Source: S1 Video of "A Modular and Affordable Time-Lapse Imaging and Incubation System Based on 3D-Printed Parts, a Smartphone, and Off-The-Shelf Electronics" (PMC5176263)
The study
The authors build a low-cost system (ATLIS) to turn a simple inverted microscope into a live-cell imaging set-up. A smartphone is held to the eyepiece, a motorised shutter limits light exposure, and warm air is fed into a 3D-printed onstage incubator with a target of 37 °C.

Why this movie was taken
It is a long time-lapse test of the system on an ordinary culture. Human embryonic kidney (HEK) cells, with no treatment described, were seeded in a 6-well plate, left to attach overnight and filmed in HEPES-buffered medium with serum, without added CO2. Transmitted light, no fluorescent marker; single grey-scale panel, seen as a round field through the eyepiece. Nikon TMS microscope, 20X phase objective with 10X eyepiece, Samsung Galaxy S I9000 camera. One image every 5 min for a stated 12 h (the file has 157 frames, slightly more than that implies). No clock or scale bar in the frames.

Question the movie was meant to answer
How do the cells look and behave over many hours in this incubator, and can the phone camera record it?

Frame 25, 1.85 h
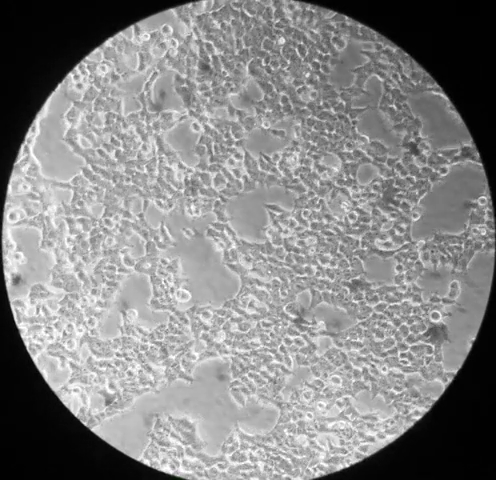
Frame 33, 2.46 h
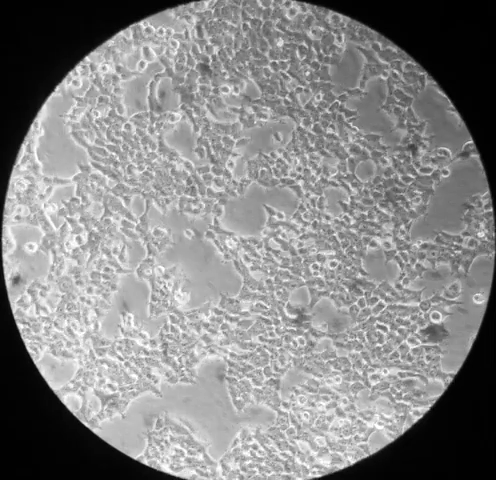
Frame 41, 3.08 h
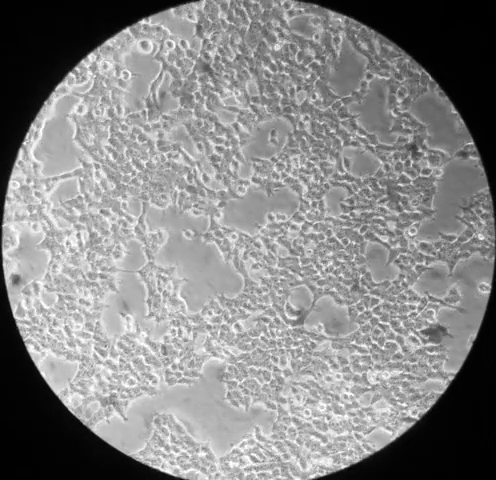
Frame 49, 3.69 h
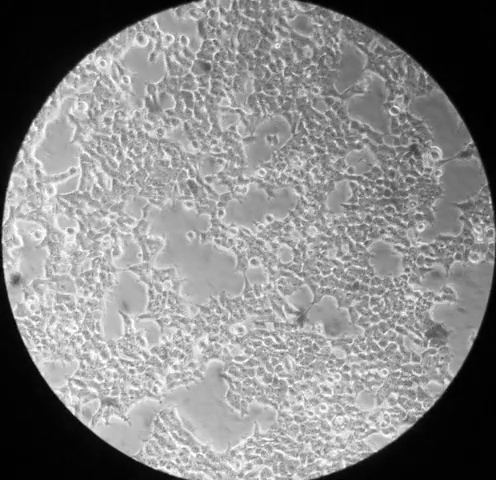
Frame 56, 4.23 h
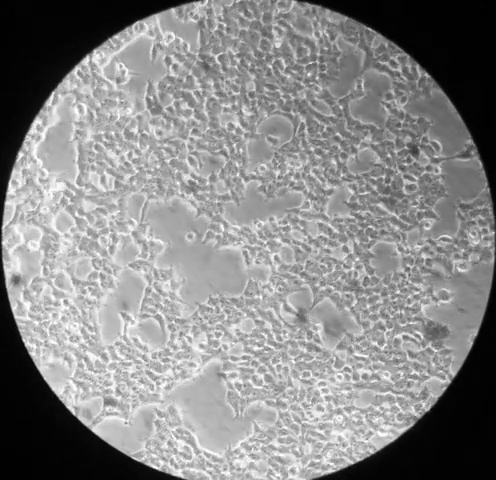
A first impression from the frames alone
Gap coarsening: small holes fill while the largest hole grows, with little change in total bare area. Seen and measured in the earlier notes: from about 1.85 to 5.85 h the left-central gap grows by about 40% while many small gaps fill and total bare plastic barely changes. Inference: this resembles coarsening of holes in a contractile film, where small holes close and large ones open around a critical size. Established knowledge: hole closing or opening in adherent sheets depends on the balance of edge protrusion, edge tension and adhesion. Mergers caused by broken partitions could explain part of the growth without a size threshold.

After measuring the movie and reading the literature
One bare patch grows while others fill
In a nearly full layer of human kidney cells one bare patch grew for about four hours while the total bare area hardly changed, but three of the four large patches shrank, so size did not decide which patch grew.

A HEK layer near confluence still holds bare patches. The first reader saw one grow while small ones filled, and proposed a critical size: larger holes open, smaller ones close. The pattern is real; the rule is not supported.

What is seen. Imaging is steady. Bare area falls early, stays nearly flat from 1.85 to 5.85 h (0.106 to 0.109 of the field, base setting; 0.137 to 0.131, loose), then falls to 0.039. During the plateau the left-central gap goes from 2480 to 6310 px, and all bare area in its neighbourhood, which mergers cannot alter, rises 50-60%.

Does size decide? Of four interior gaps above 1000 px at frame 25, one grew; of sixteen smaller ones, three did. The largest, at the bottom, lost a third of its area. With mergers removed and the left-central gap set aside, margin speed is unrelated to starting area above 300 px at all three settings. Weak positive trends appear when tiny gaps are included, or when mean area is used at one setting; they are as strong in the phases when everything fills, and detection loss of small gaps would produce them. The scratch wound, a far larger gap, only closes. The first reader's refutation condition is met within these limits.

Is it merger? Only in part. Two persistent mergers into this gap at each setting brought about a fifth of its growth, and across the field mergers do not clearly outnumber splits (6:3, 11:7, 4:6). Two thin strands are seen to disappear beside the gap.

Is it cell movement? Beside a gap, outward movement goes with growth and inward with filling (rho 0.42 over 42 gap-windows without the two largest gaps, 28 of 42 in sign). But only one of five windows is significant alone, and the outward movement around the left-central gap itself is matched by 13-23% of random centres. The earlier impression of a specific flow that reverses late does not survive this test. A cluster of cells leaving the margin may also have helped.

The cause is untested: tension, myosin and adhesion cannot be read from this file, and there is one field from one dish. Most growth is plain margin retreat, in a sheet that later fills.

The paper reports normal proliferation; Fig 5a shows the enlarged gap at 8 h without comment. Local control of margin movement (PMC4510701) and opening of holes by contraction or flow (PMC10008632, PMC13469578) are in print. This is ordinary sheet rearrangement, of low interest.

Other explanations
1. Size-threshold coarsening. Likelihood 0.05. Against: 1 of 4 large gaps grew. With mergers removed and this gap left out, margin speed in frames 25-96 does not depend on area above 300 px (rho 0.05, 0.02, -0.18; p 0.65, 0.85, 0.10), and gaps over 1600 px shrink on average. For, stated openly: over all sizes rho on starting area is 0.20 base (p 0.011), 0.10 loose (p 0.16), 0.23 strict (p 0.003), and rho on mean area above 300 px is 0.24 (p 0.023) base, 0.18 and 0.07 in the others. Mean area contains the change itself, and small gaps vanish under the detection limit; the all-size trend is at least as strong in the early and late filling phases.
2. Merger alone. Likelihood 0.1: directly absorbed area is about a fifth. Label propagation, which also credits later growth to the joined gaps, gives about 36%.
3. Curvature-driven smoothing. Likelihood 0.3 as a minor contributor: rho 0.16, falling to 0.09 and 0.06 when shape is taken 15 and 30 min earlier, so partly noise.
4. Cell detachment. Likelihood 0.15 as a contributor: a bright cluster at the lower margin goes between frames 33 and 41; not counted elsewhere.
5. Artefact. Likelihood 0.03: three settings agree and it is visible by eye.
Rivals 3 and 4 can act together with the main explanation.

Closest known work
Nearest: PMC4510701 (opened, passages read). Speed of an epithelial gap margin depends on local curvature; protruding margins retract when crawling is blocked. Same: margin behaviour is set locally. Differs: MDCK, designed gaps that close; no exchange between gaps. PMC10008632 (opened, passages): smooth-muscle sheets open holes by contraction and dewet into clusters; here gaps later fill. PMC13469578 (opened, passages): simulation in which sheet flow opens holes; one hole at a time. PMC12527913 (opened, two short passages): closing modes by edge curvature. What is left as new is only the measured plateau with one growing gap in a HEK culture. 10 searches with a word-matching tool; absence from them is weak evidence.

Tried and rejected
My first claim that merging mainly enlarged the gap: the count of persistent mergers does not support it. My claim that cells flow specifically out of this gap and reverse later: random centres and other windows do not support it; the small errors in a check treated overlapping windows as independent. First tracking used a wrong seed, corrected in a check. The unlagged curvature test is noise-inflated. A failed displacement run was replaced by one with a positive control, recovered to about 0.06 px. Flow by sector is uneven around the gap. The strand lost at frames 51-59 was seen by eye but not picked up as a merger by the automatic count, so that count can miss small ones.

